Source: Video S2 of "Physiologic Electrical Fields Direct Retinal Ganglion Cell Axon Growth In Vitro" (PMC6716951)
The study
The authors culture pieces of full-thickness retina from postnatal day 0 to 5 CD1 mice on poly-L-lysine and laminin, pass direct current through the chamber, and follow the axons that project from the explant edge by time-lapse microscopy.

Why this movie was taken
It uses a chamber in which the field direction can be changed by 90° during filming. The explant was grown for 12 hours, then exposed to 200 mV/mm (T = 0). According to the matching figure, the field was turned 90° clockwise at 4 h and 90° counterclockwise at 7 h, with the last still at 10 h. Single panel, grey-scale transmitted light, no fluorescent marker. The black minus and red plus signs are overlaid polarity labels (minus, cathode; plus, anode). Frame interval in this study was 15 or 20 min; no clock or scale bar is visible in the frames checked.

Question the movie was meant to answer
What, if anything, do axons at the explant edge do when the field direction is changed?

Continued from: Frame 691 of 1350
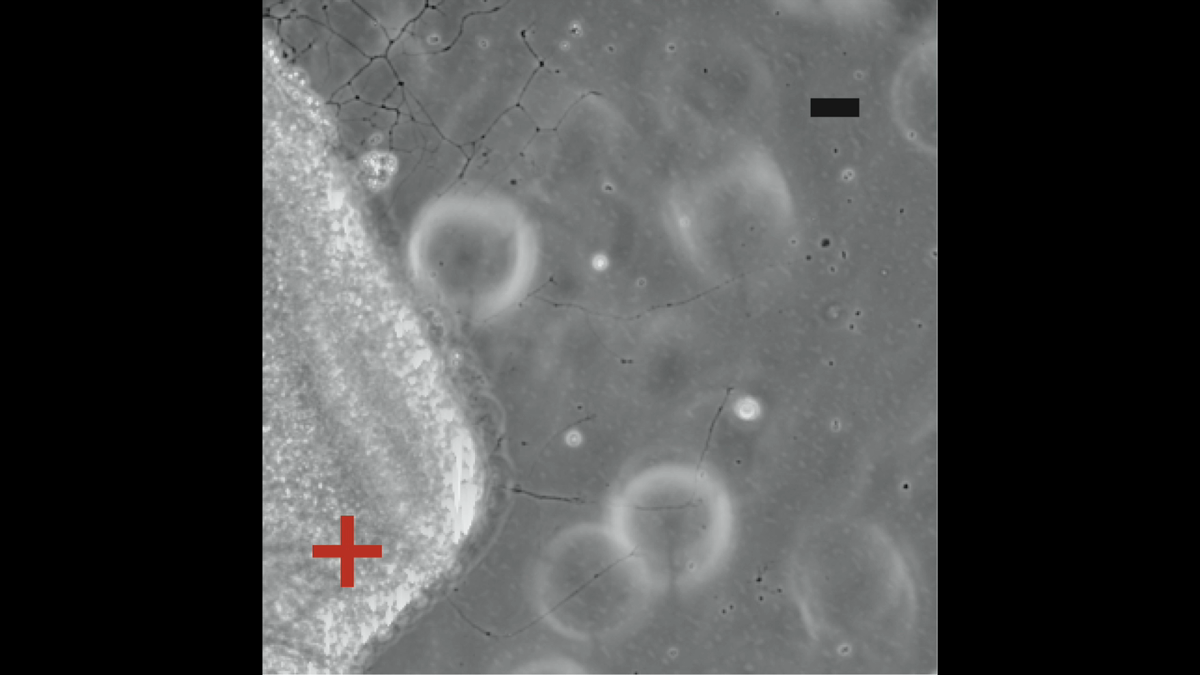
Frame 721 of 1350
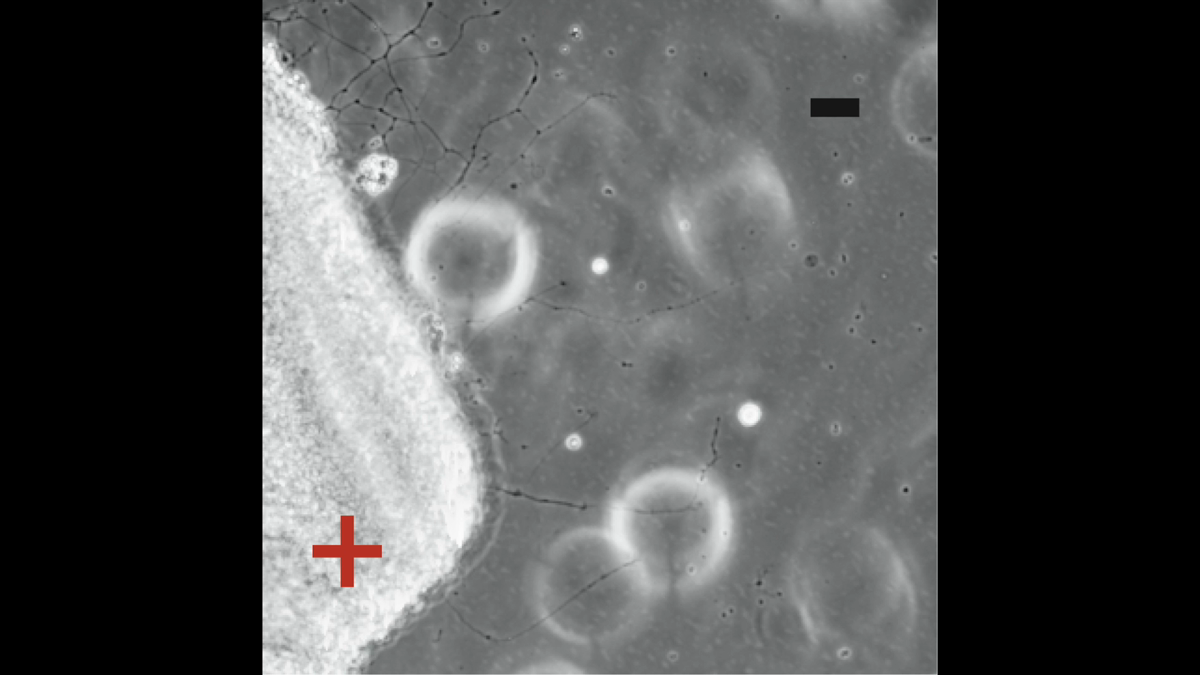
Growth cones divide here between retraction and continued cathodeward growth, although the field has not turned again. The lower long axon, which had been advancing, shortens and its distal segment goes from straight to kinked, probably because the tip lost adhesion and the shaft went slack. The middle axon's far end stays missing even though contrast has improved, so that loss looks real. The dark clump beyond it has shifted and paled, so it may be drifting debris rather than the axon remnant I implied.

Elsewhere, the fine branch beside the upright axon straightens and reaches slightly farther toward the cathode. So does the slender process that leaves the tissue and crosses the middle axon near its base, and the middle axon's own base now leans onto it, as adhesive shafts can. The upright axon swaps its kinks for a smooth bow but does not rebuild its cathodeward arch, which fits changing tension more than steering. The mesh also reroutes, as adhesive, tensioned strands can. The short lower axon barely advances, yet keeps its turned shape, so an established turn can outlast active growth.

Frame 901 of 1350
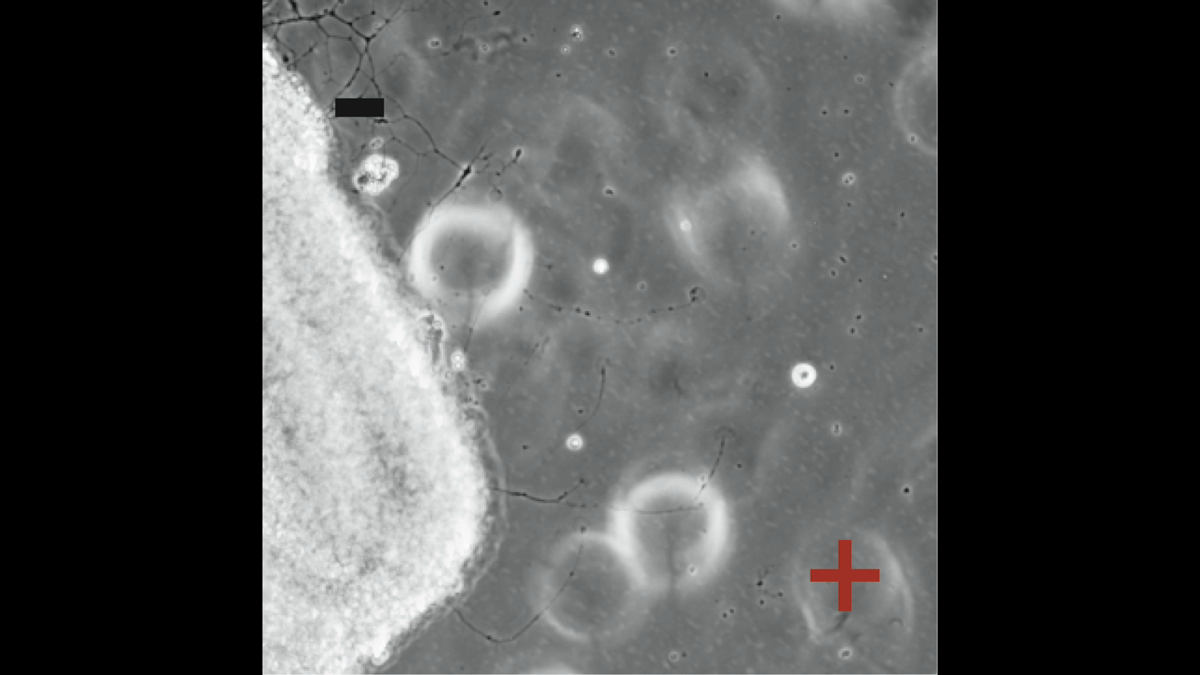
Growth cones are re-aiming again, now that the cathode has returned to the side it occupied at the start. Before the switch, a slender process between the long axons reached out almost directly toward the second cathode; afterward its tip curves back toward the restored one. The lower long axon first shortens and straightens, regrows, then hooks its tip the same way, while a side branch appears on its proximal shaft. The short lower axon veers likewise, its tip bending first and its distal shaft then sweeping across, so detachment, recoil and re-adhesion may contribute alongside new actin protrusion. Agreement among separated tips strengthens the case that direction is read continuously.

Not everything steers. The upright axon began retracting before the switch and ends as a stubby knot; its fine companion shortens too. The process that crossed the middle axon lets go of it and swings back, and in the same step the middle axon's link to the tissue disappears, leaving a beaded length with a curled outer end. Its base had been lying on that process, so the release may have broken it. The mesh thins into fewer strands nearer the cathode. The lone cell briefly roughens and shifts toward the second cathode, then stops; drift remains possible.

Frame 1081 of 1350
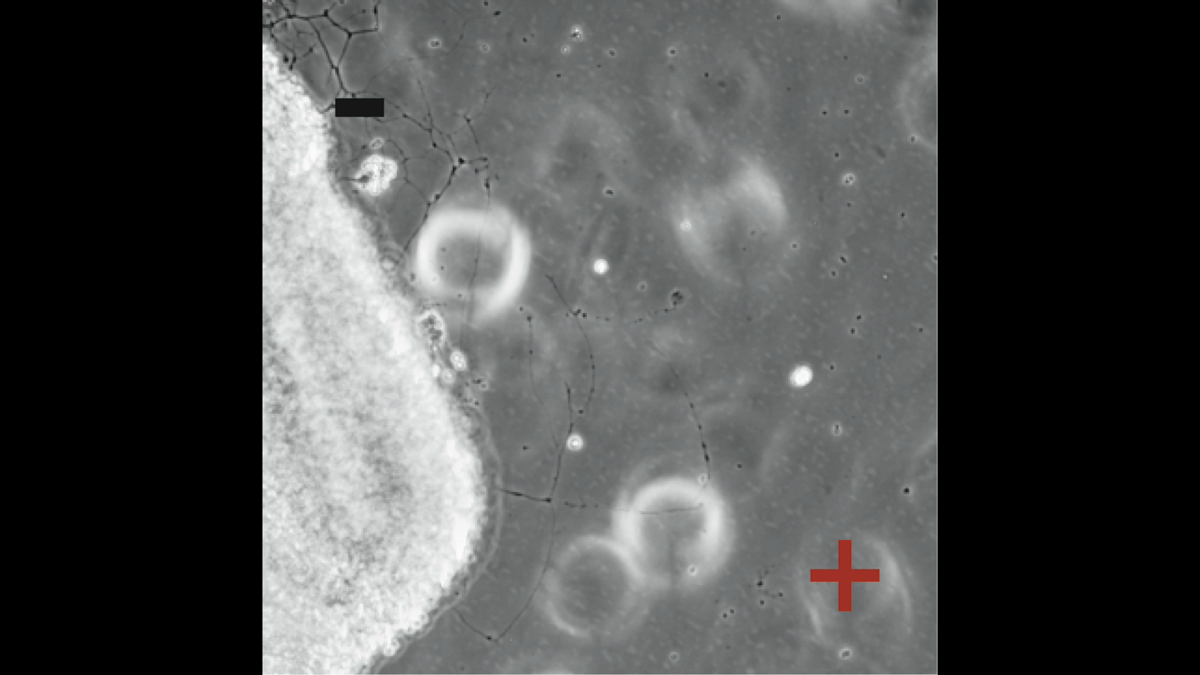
The separated growth cones now commit to the restored field, adding long segments that head back toward the cathode. The lower long axon's hooked tip gives way to steady growth, and the slender process lengthens in a smooth arc that crosses the remains of the middle axon; both new segments run within about 15° of the cathode's direction. Late on, finer branches leave the slender process's shaft, and one extends quickly. Nearer the explant, the process that had let go of the middle axon advances along the tissue edge to the stubs beside the upright axon's knot, which has sprouted short branches. Such broad agreement makes biased protrusion likelier than recoil, though contact probably guides the process that joins the mesh.

The short lower axon's tip reaches the lower long axon where that axon's side branch leaves, and its shaft straightens. The slender process then gives up its old base and becomes continuous with the branch. In other explant cultures, axon shafts zip together like this when adhesion outweighs tension (PMC5478281), so the growing tip beyond may belong to any of these axons.

The middle axon, cut off from the tissue, shortens from both ends as a string of beads, as a degenerating fragment would. The lone cell stays rounded.

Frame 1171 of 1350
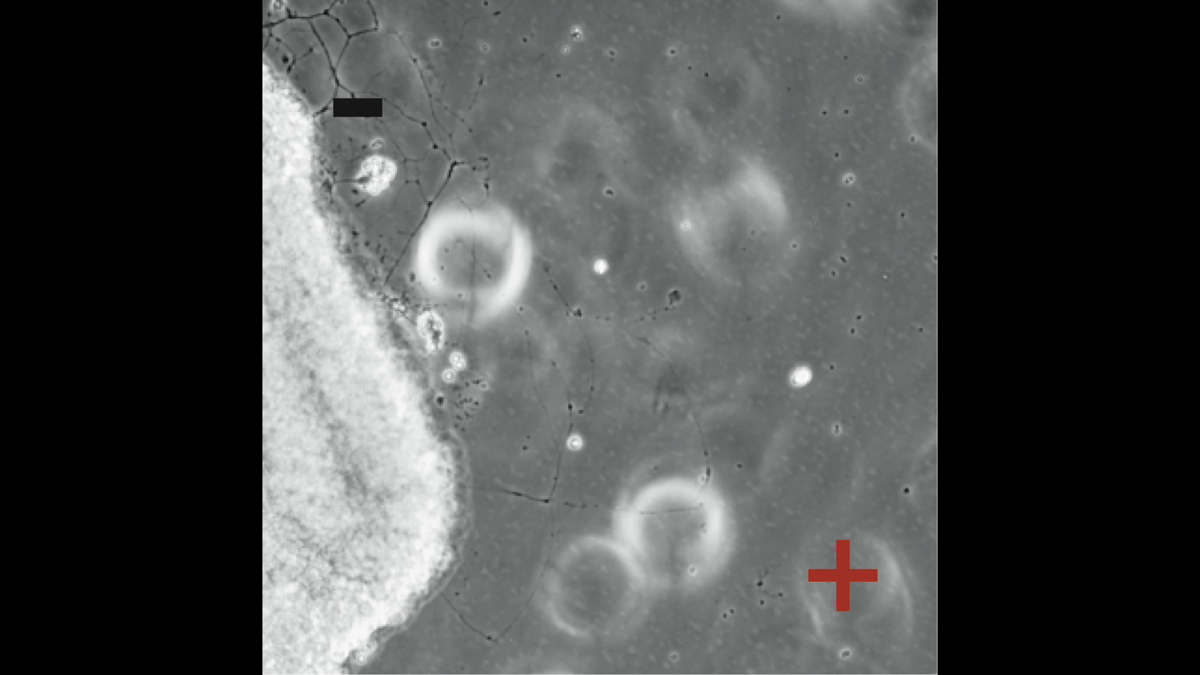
One growth cone does nearly all the growing toward the restored cathode while the tissue behind it pulls away. The fine branch from the slender process adds by far the most, running within about 5° of the cathode's direction. It crosses the strand that climbs to the upright axon's knot and continues beyond it, so it is neither captured by that shaft nor guided along it. The lower long axon has almost stopped, its tip only shifting, and the slender process and its other fine branch barely move. Separated axons thus keep their shared heading, but few still extend.

The explant retreats in steps, most strongly at the end, with margin and outer fringe moving together. It exposes axon bases and leaves granular cells or debris on the substrate, suggesting weakened adhesion plus actomyosin contraction. The strand running from the tissue to the upright axon's knot straightens, as an adhesive shaft under tension would. That pull is toward the explant and cannot easily account for distal lengthening, which still favours biased protrusion at the tip.

The upright axon's branches rearrange without a clear turn, and the middle axon's remnant and the rounded lone cell barely change. A dark strand still tethers the exposed cell cluster to the margin and lengthens as the tissue withdraws.

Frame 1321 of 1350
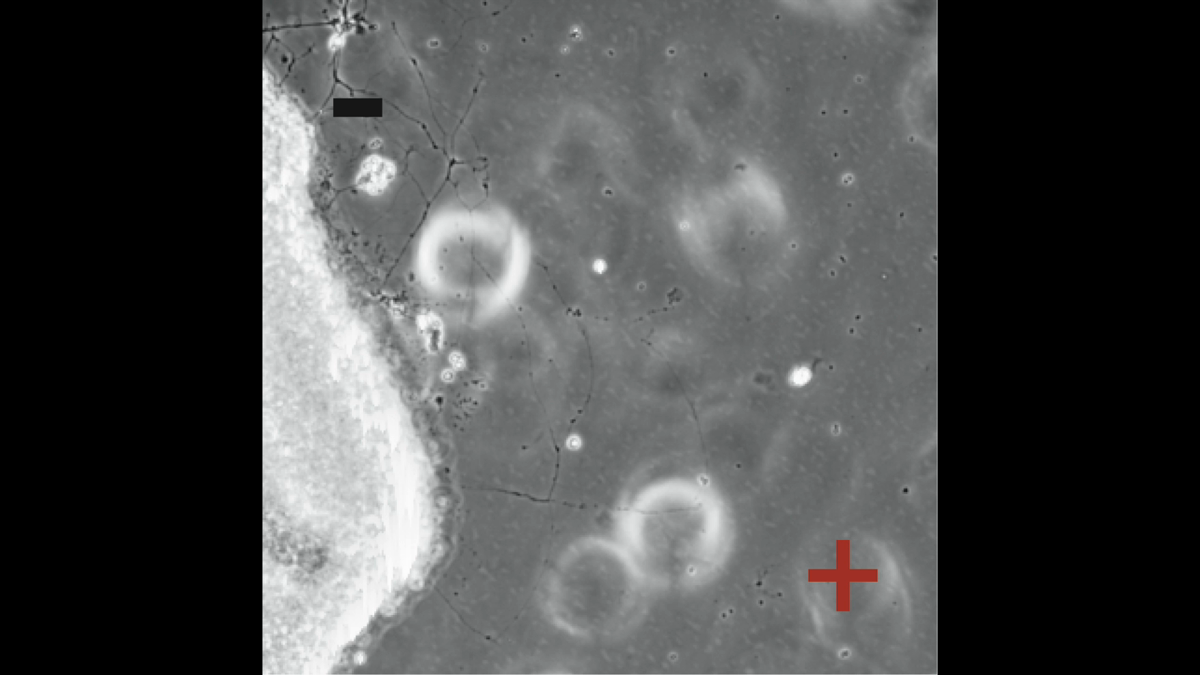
Growth at the axon tips has now all but stopped, and the network mostly consolidates what it has built, with the restored field unchanged. The fine branch that had crossed toward the cathode becomes traceable as one continuous strand, but its tip gains almost nothing. The other fine branch beside it withdraws its shaft into their shared fork, leaving a bead behind on the substrate; the fork itself stays put. The lower long axon's end straightens and splits into two short prongs without advancing, and the upright axon's branches become more continuous. A stall across separated tips while the cathode stays in place suggests that the field gives direction but does not by itself keep axons growing. Ageing of the culture or pull from the tissue could each contribute.

Nearer the cathode, rounded cells or debris enter the mesh from beyond the field and settle at a junction, while loops there collapse into a few taut strands, probably through contraction.

The explant pulls back abruptly, then partly re-spreads, so its retreat is reversible. Its fringe rounds into bead-like cells as adhesion weakens, exposing axon bases, yet the turned axons keep their corners. The lone cell stays rounded; a late dark projection may be only debris.

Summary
Retinal axons grow at their tips, where actin protrusion and laminin adhesion set direction and microtubules probably consolidate the new shaft. Times come from the matching figure and are approximate: the movie has no clock, and its 45 images place both switches after equal runs of 14, which 4 h and then 3 h of even sampling would not give. In the first field (0 to about 4 h), the upright axon sent a branch toward the cathode into the network, and the isolated lower long axon turned its end by roughly 120° toward it, while others stalled. After the first turn (about 4 to 7 h), early changes were small re-anglings. By frame 631 the short lower axon had bent sharply, the lower long axon's end had swung round, and the stalled middle axon had resumed growth, all toward the new cathode. After the second turn (about 7 h onward), separated tips hooked, then added long segments toward the restored cathode. Older shafts mostly kept their corners, though adhesion and tension moved some. The outermost axon's end fragmented, the middle axon was cut off from the tissue, and the upright axon shrank to a knot. The network coalesced into fewer strands, and the explant retreated with brief re-spreading. Late growth nearly stopped.

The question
The movie answers this partly, but with strong support. Actively growing axon tips re-aim toward the cathode after each turn, by adding new axon while older shafts largely stay put. In the first field, contact and outward growth confuse the crowded group, but the lower long axon turned alone on open substrate (frames 361 to 421). Frames 451 to 691 show separated axons turning toward the second cathode. Frames 901 to 1171 show re-aiming toward the restored one, with new segments mostly within about 15° of it, and frame 1321 retains both later bends. The same paper's 180° reversal movie agrees: a tip makes a U-turn while its shaft stays. In chick retina, too, fields orient ganglion cell axons toward the cathode, through integrin and extracellular calcium (PMC10313674). Stalled or retracting axons do not steer reliably. One explant, few axons and no unturned or field-free control leave chance, flow and chemical gradients open; the mechanism is not shown.

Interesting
First, growth direction and segment survival seem separable: the middle axon grew cathodeward, then lost its tip, while the field stayed unchanged, and late on most tips stalled while still facing the cathode. The field may bias protrusion without stabilising microtubules. I am fairly sure of the losses, less of their cause. Image actin and EB3 together, and test whether low-dose taxol preserves turned segments.

Second, shafts changed partners independently of steering. The slender process abandoned its own base and joined a side branch of the lower long axon (frames 901 to 961), and the middle axon lost its link to the tissue when a process it lay against let go (frames 871 to 901). In olfactory explants, adhesion zips shafts together, while pull from a contracting explant unzips them (PMC5478281). I am fairly sure of the rerouting, not the force, and shaft identity beyond a junction is uncertain. Label single axons, cut strands by laser to measure recoil, or block L1 or NCAM.

Third, the explant margin retreated in steps and partly re-spread, while the lone cell rounded, re-spread and rounded again. Non-neuronal cells may lose adhesion or contract under current, pulling on axons. The changes are clear, but a field effect is a guess. Compare field-free explants, label glia and inhibit myosin II.

